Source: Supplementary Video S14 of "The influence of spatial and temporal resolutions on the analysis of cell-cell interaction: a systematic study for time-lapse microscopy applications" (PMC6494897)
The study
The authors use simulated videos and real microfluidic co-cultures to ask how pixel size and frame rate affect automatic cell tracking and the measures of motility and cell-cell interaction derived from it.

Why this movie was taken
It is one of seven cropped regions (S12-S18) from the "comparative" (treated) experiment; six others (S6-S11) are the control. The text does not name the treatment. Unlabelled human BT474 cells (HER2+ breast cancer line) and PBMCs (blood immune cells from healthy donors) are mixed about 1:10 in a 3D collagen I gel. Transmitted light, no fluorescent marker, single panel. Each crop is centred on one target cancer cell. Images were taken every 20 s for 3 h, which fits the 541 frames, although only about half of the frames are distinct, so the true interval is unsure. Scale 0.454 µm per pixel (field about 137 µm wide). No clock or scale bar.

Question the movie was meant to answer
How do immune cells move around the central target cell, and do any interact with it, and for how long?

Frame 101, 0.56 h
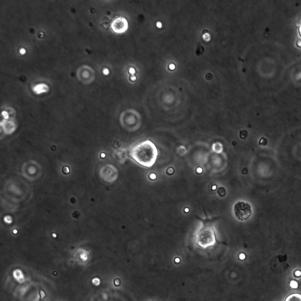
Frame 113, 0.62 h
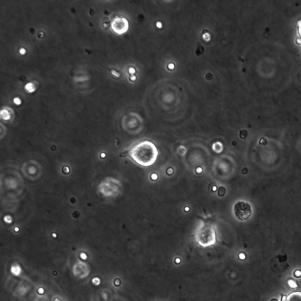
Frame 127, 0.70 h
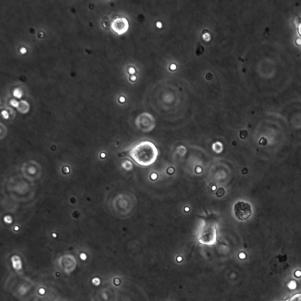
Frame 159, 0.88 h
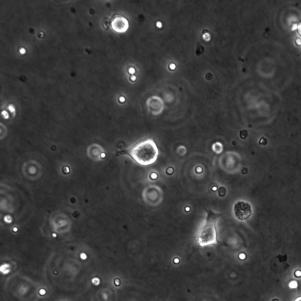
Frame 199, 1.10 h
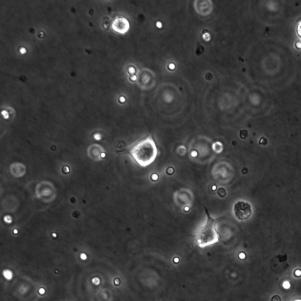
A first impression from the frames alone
Lateral contacts with the target repeatedly fall on the side of its process, even after the process is gone. Seen: the second visitor touches the process (0.56 h) and a visitor, probably the same cell, returns just below it (0.70 h). The third reaches the process (1.31 h) before settling at the upper left shoulder. The fourth attaches to the left flank at 2.55-2.66 h, about an hour after the process shrank, pauses over the faint small body nearby, and returns to the same flank. Immune cells also search to the right and below, yet none makes a comparable sharp lateral contact there. Inference: a collagen fibre aligned by the target's pull, or adhesive residue left by the process, may act as a road and docking site. Contact guidance along aligned collagen is established for crawling leukocytes. With only about four visitors, and identities uncertain, chance or a shared depth on that side remains possible.

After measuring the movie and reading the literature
Immune visitors favour one side of cancer cell
In one movie, most immune contacts with a single cancer cell fell on its left and upper-left side, but with only three or four visitors and no such pattern around process-bearing cancer cells in the other movies opened, nothing shows that the cell's process guided them.

The test that would decide this, contact angle against process direction scored blind in all 13 crops with shuffled tracks, was not run; fibre and depth tests are impossible with these images. What follows concerns one target and about four visitors.

A side bias is there. Of 199 octant-frames with a sharp bright object just outside the target, 165 lie between 90 and 225 degrees (180 = left), and 126 lie in the 135-225 degrees around the process. These are frames, not events. Visitor 1 overlaps the top while blurred. Visitor 2 drifts over the process tip at f97-105, also blurred; a small cell, probably the same one, touches just below at f125-131. Visitor 3 passes the tip, dwells near 140 degrees, 40-45 degrees off the process, then crosses the target and leaves at upper right. Visitor 4 contacts the left flank at f459-474, pauses near the faint body and returns. Only visitors 3 and 4 are clearly sharp lateral contacts. On the last return the target forms a new left-pointing cone and thread (f515-524), so the site is not simply bare. Drift is under 1 px.

The measurements disagree on whether chance is enough. A uniform null gives p about 0.03-0.04. Against traffic at 30-60 px, 53% of which lies in the contacted sector, three visits give p=0.15; against traffic at 60-100 px, p=0.007. The first null is lenient, because it includes the visitors' approaches and a sector chosen afterwards. So a local bias within 60 px is not excluded. Sharp cells to the right stayed at about 46 px or more, apart from visitor 3 leaving.

The process is a poor cause. Of the other movies opened, 0 of 5 clearly repeat the pattern. By eye, about 2 of 14 visits to process-bearing cells in S17, S13 and S6 were at the process: one passing a tip in S13, one on a former base in S6. In S13 and S17 the target also has pointed corners beside visitors, which could be cause or consequence of contact. S16-S18 overlap and are not independent fields. Contacts cover all 360 degrees in S13 and S16, but only 140 in S18, as narrow as S14.

No fibre is visible, and the faint body precedes these visits, so it need not be residue. The source paper scores time within a radius, not direction. Cell-made collagen guidance (PMC8956187) and serial T-cell contacts (PMC8410835) are known; what is left is one description.

Reading: a real one-sidedness in one target, most likely few visitors, uneven nearby traffic and returning cells (about 65%). Why traffic is uneven is untested.

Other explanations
1) Aligned collagen or a gel track leading to the left flank: ~12%. For: visitors 2 and 3 pass the process tip; visitor 4 leaves and returns along nearly one line; p=0.007 against 60-100 px traffic. Against: no fibre seen; visitors arrive from upper left, below and above; visitor 3 settles 40-45 deg off the process. Untested: fibre imaging. 
2) Adhesive residue or attraction to the faint body: ~8%. For: visitor 4 pauses there and a thread appears at f515-524. Against: the faint body is present at f27-f93, before these visits, and visitor 3 does not stop on it. Untested: membrane label. 
3) Contact makes the target reach toward the visitor, reversing cause and effect: ~10%. For: the new cone and thread at f515-524 arise as visitor 4 returns; in S13 (f245-260) and S17 (f245-258) the target has a pointed corner beside a visitor. Against: the first S14 process was there at f1, before visitors 2-4. 
4) Projection only (different depths): likely for visitor 2, unlikely for the sharp visitors 3 and 4; ~5% for the whole pattern. 
5) Drift or repeated frames: excluded. 
Return behaviour of single cells is part of the best explanation. The small body beside the target at f479-495 is seen; that it is a detached fragment is inferred.

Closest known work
Nearest opened: PMC8956187 (passages): single HT-1080 tumour cells align collagen and then migrate more persistently along their own cue. Same: a cell-made road. Differs: guides the tumour cell itself, not immune visitors. PMC8410835 (passages): cytotoxic T cells deliver serial contacts that add up. Same: several visitors to one tumour cell. Differs: timing and number, not contact site. Not opened, abstracts only: PMC6650390 (NK-target assay in collagen), PMC7669268 (CTL swarming). Searches gave no paper on contact site relative to a tumour process. Left as new: only a description of one-sided contacts on one target; no mechanism.

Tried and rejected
Kymograph centred on the wrong point, redone. The mobile-pixel map failed for S6 because of its brighter background; S6 was judged by kymograph and frames. Track linking crashed, redone; the linked track f229-460 may join different cells. The darkest-pixel angle did not follow the process, so its direction is by eye. Positive control: the same contact measure finds contacts over all 360 deg around the S13 and S16 targets, 145 deg in S14, 140 in S18, 275 in S17 and 225 in S6. The S17 values are affected by static neighbours and failed segmentation at mid-movie, so S17 was judged by frames. p=0.008 for 5 contacts was rejected because it counts returns as independent. Not run, tool calls exhausted: blind contact angles relative to process direction in all 13 crops, and shuffled tracks.

